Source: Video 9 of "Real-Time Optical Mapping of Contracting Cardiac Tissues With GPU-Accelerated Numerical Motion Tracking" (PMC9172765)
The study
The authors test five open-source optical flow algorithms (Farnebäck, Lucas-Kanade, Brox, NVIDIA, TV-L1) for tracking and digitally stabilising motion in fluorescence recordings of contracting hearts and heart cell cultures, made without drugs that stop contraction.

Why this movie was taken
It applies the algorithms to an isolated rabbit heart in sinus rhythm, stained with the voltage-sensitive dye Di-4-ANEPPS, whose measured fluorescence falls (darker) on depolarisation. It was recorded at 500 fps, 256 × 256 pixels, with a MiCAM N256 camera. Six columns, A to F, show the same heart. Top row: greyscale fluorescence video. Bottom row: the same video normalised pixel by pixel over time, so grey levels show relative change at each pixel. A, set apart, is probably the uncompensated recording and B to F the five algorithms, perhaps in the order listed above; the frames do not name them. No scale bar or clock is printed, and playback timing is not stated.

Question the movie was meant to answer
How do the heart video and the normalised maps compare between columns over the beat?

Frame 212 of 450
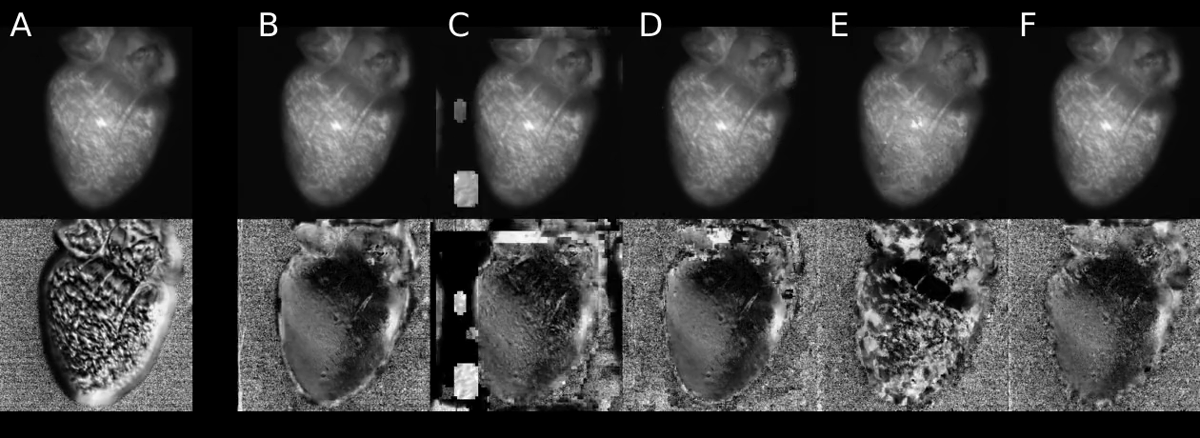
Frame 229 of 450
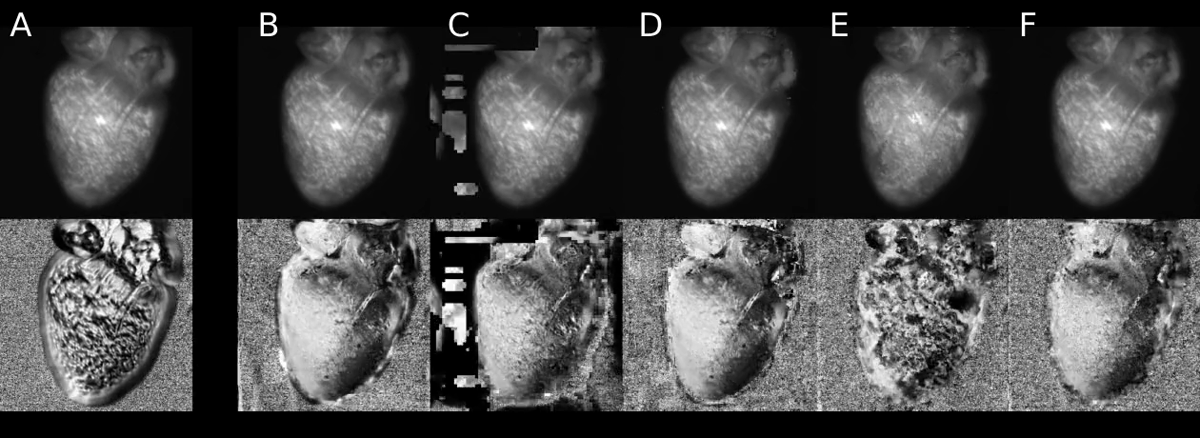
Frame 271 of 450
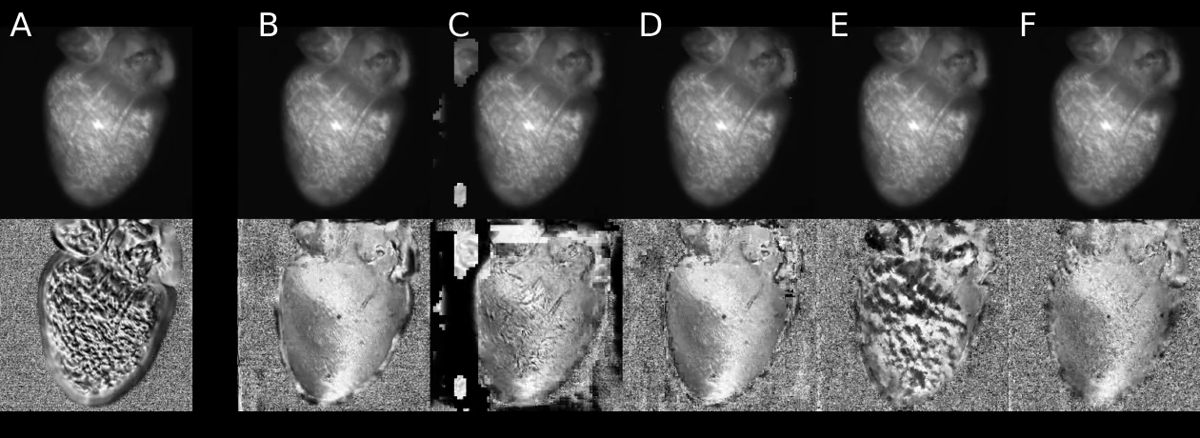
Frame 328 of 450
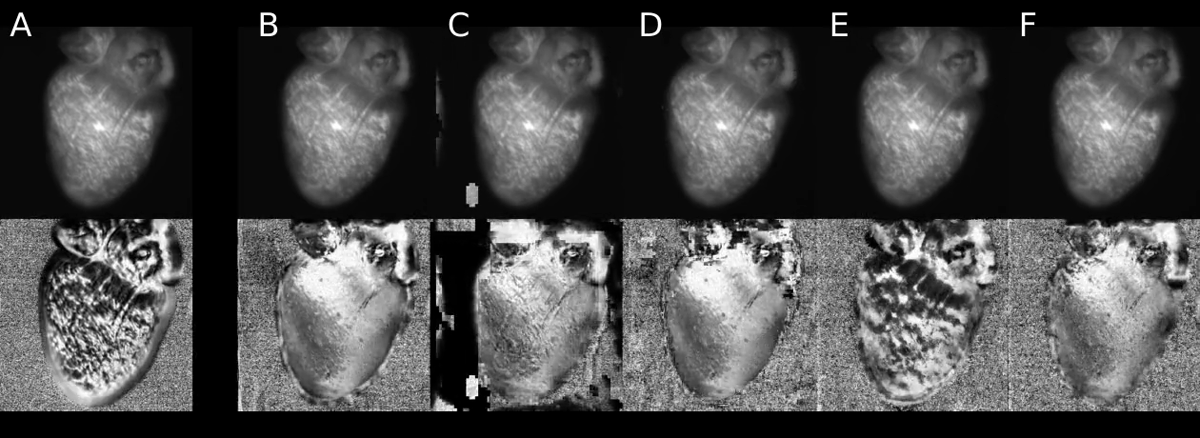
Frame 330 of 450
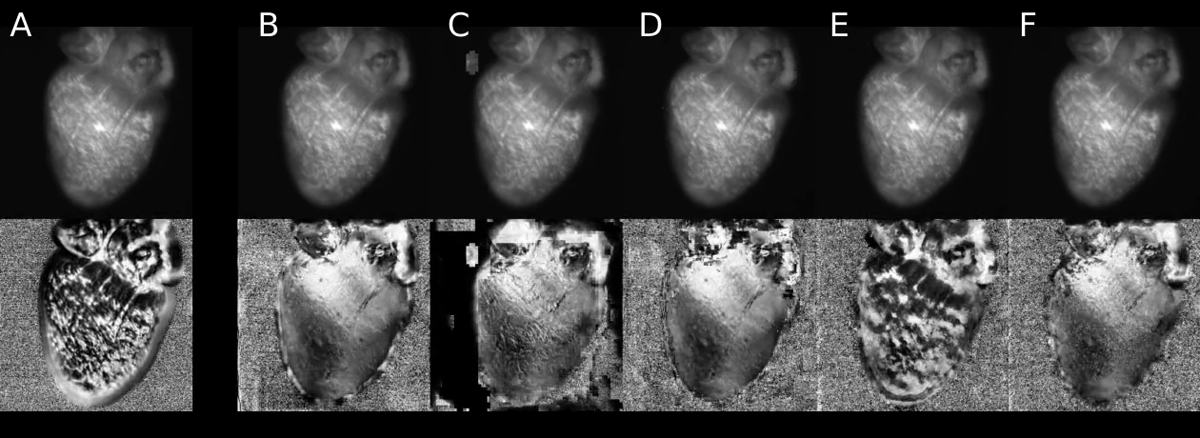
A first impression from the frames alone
A second, low-starting atrial darkening follows two of three observed ventricular beats at a nearly fixed delay. Seen: near frames 212 and 346, an abrupt darkening rises from the basal margin into the atria about 15-16 frames after ventricular onset. In frame 347 it is continuous with the dark ventricular base, whereas the usual atrial step (frames 180-181) begins on the roof with a light ventricle. The first beat lacks it at this phase (frames 116, 129). The ventricle-to-atrium delay (15-16) nearly equals the normal atrium-to-ventricle wait (16-17). Inference: a fixed delay after the ventricle, a low origin and intermittency suit retrograde conduction or an AV nodal echo at least as well as a random atrial ectopic focus. The unlabelled alternative is ventricular pull on the AV ring during early contraction.

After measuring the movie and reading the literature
Extra low-starting atrial waves in "sinus rhythm"
In one rabbit heart labelled as being in normal rhythm, 3 of 7 waves in the upper chambers start near the edge facing the ventricles instead of at the top, and none of these 3 is followed by its own ventricular beat.

What cannot be tested comes first. There are no electrograms, no motion-arrested or ratiometric control, and no other movie that shows atria well enough. The mechanism is therefore open.

The movie shows one isolated rabbit heart described as being in sinus rhythm. Its atria darken abruptly seven times, near frames 7, 87, 180, 212, 313, 345 and 427. Four precede a ventricular beat by 17-18 frames and spread downward and leftward from the roof. Three (7, 212, 345) start low and spread upward and leftward. The vertical direction separates the two groups in 7 of 7 events, in all three usable tracking columns. It does not fully reverse the wave: both groups travel leftward, and in the top of the atrium the extra waves are nearly level.

The reader's two events are confirmed after 2 of 3 complete ventricular beats. Beat 1 has no such front at the matching phase, with basal displacement at least as large. Of 311 event-free windows per column, only 3-5 look like a coherent front, all at ventricular onset and smaller than the extra events. The falls at 212 and 345 are also in the un-normalised video, including the uncompensated column. Some measurements are weaker: frame 7's raw fall is at or near the null, as are those of two normal beats, and column D at 345 is only just above it. Pixelwise map correlations do not separate the groups cleanly.

I read these as true atrial depolarisations. The fixed-delay argument is weaker than the reader thought. Two events follow their ventricle by 14.7 and 15.1 frames, but also follow the previous atrial beat by 31.9 and 32.5, so timing cannot tell an echo from a coupled ectopic beat. Frame 7 comes about 33-37 frames after its ventricle, an estimate because that onset is off film. It breaks a constant delay in 1 of 3, and no ventricular activation is then under way to bleed upward. I put a focus near the AV groove at about 45% and an AV nodal echo at about 40%. None of the three is followed by its own ventricular beat, which fits a refractory AV node (inference).

The paper's still (Fig 3D), Figs S4 and S6 and the passages read treat only the ventricle in this heart. Atrial echoes in rabbit nodal preparations are known (PMC11009421), as is AV ring pacemaking (PMC6692414). What is left as new is one further case: spontaneous, low-starting, non-conducted atrial beats visible in a contracting heart. Electrograms would decide its cause.

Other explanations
1. AV nodal or nodal-atrial echo, about 40%. For: low exit, intermittency, 2 of 3 V-A delays nearly equal. Against: the third is more than twice as long (estimated), though variable return is possible. Coupling to the previous atrial beat (31.9, 32.5) is as constant as V-A, so timing cannot separate the two. Test needed, not possible here: His and atrial electrograms.
2. Stretch-triggered atrial depolarisation, about 6%. For: 2 of 3 occur in early contraction. Against: beat 1 has similar or larger basal displacement with no wave (1 of 1 control); frame 7 is in another mechanical phase.
3. Concealed accessory pathway, about 3%. Predicts a constant delay.
4. Motion or illumination artefact, about 6%. For: weak patchy falls do occur near 27, 159 and 382 (15-36% of pixels); the extra event at 345 in D is barely above the null; the dark ventricular base may mix into the lower rim at 212 and 345. Against: three-column agreement, raw-column falls at 212 and 345, signs kept without the lower rim.

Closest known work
Nearest: PMC11009421 (opened): rabbit AV node preparations show atrial echo beats from intranodal or nodal-atrial reentry. Same: species, echoes back to the atrium. Differs: paced prematurity and electrodes, not spontaneous beats in a contracting whole heart.
PMC6692414 (opened): AV ring tissue can pace; simulated premature AV-ring beats transiently suppress the sinus node. Differs: rat tissue and a model.
PMC7264405 (opened): motion-tracked beating rabbit hearts; keyword passages concern ventricles, none describes atrial ectopy.
Not opened: PMC4352155 (abstract, escape-echo beats in a patient), PMC11269071 (abstract, AV ring tachycardias), PMC6224482 (abstract, tracking method).
Left as new: only that such spontaneous beats can be seen, in one heart, in an uncoupler-free recording labelled sinus rhythm.

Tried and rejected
- Motion of the AV ring as sole cause: against it are tracked displacement and the one beat-1 control.
- Normalisation artefact: rejected for 212 and 345 by raw falls; not settled by amplitude for frame 7.
- Single-algorithm artefact: B, D and F agree. C and E were too corrupted to use.
- Chance fronts: 3-5 of 311 null windows per column, all at ventricular onset.
- Signal confined to the lower rim: signs survive its removal, weakened.
- Strictly fixed V-A delay: fails in 1 of 3.
- Repeated frames: none identical, minimum neighbour difference 6.1.
- Pixelwise map correlation is only moderate within families (B: extra 0.44-0.52, normal 0.41-0.68; F: extra 0.49-0.68, normal 0.25-0.46), and some cross-family values are as high as 0.38; it does not separate the families cleanly, so the claim rests on plane fits.

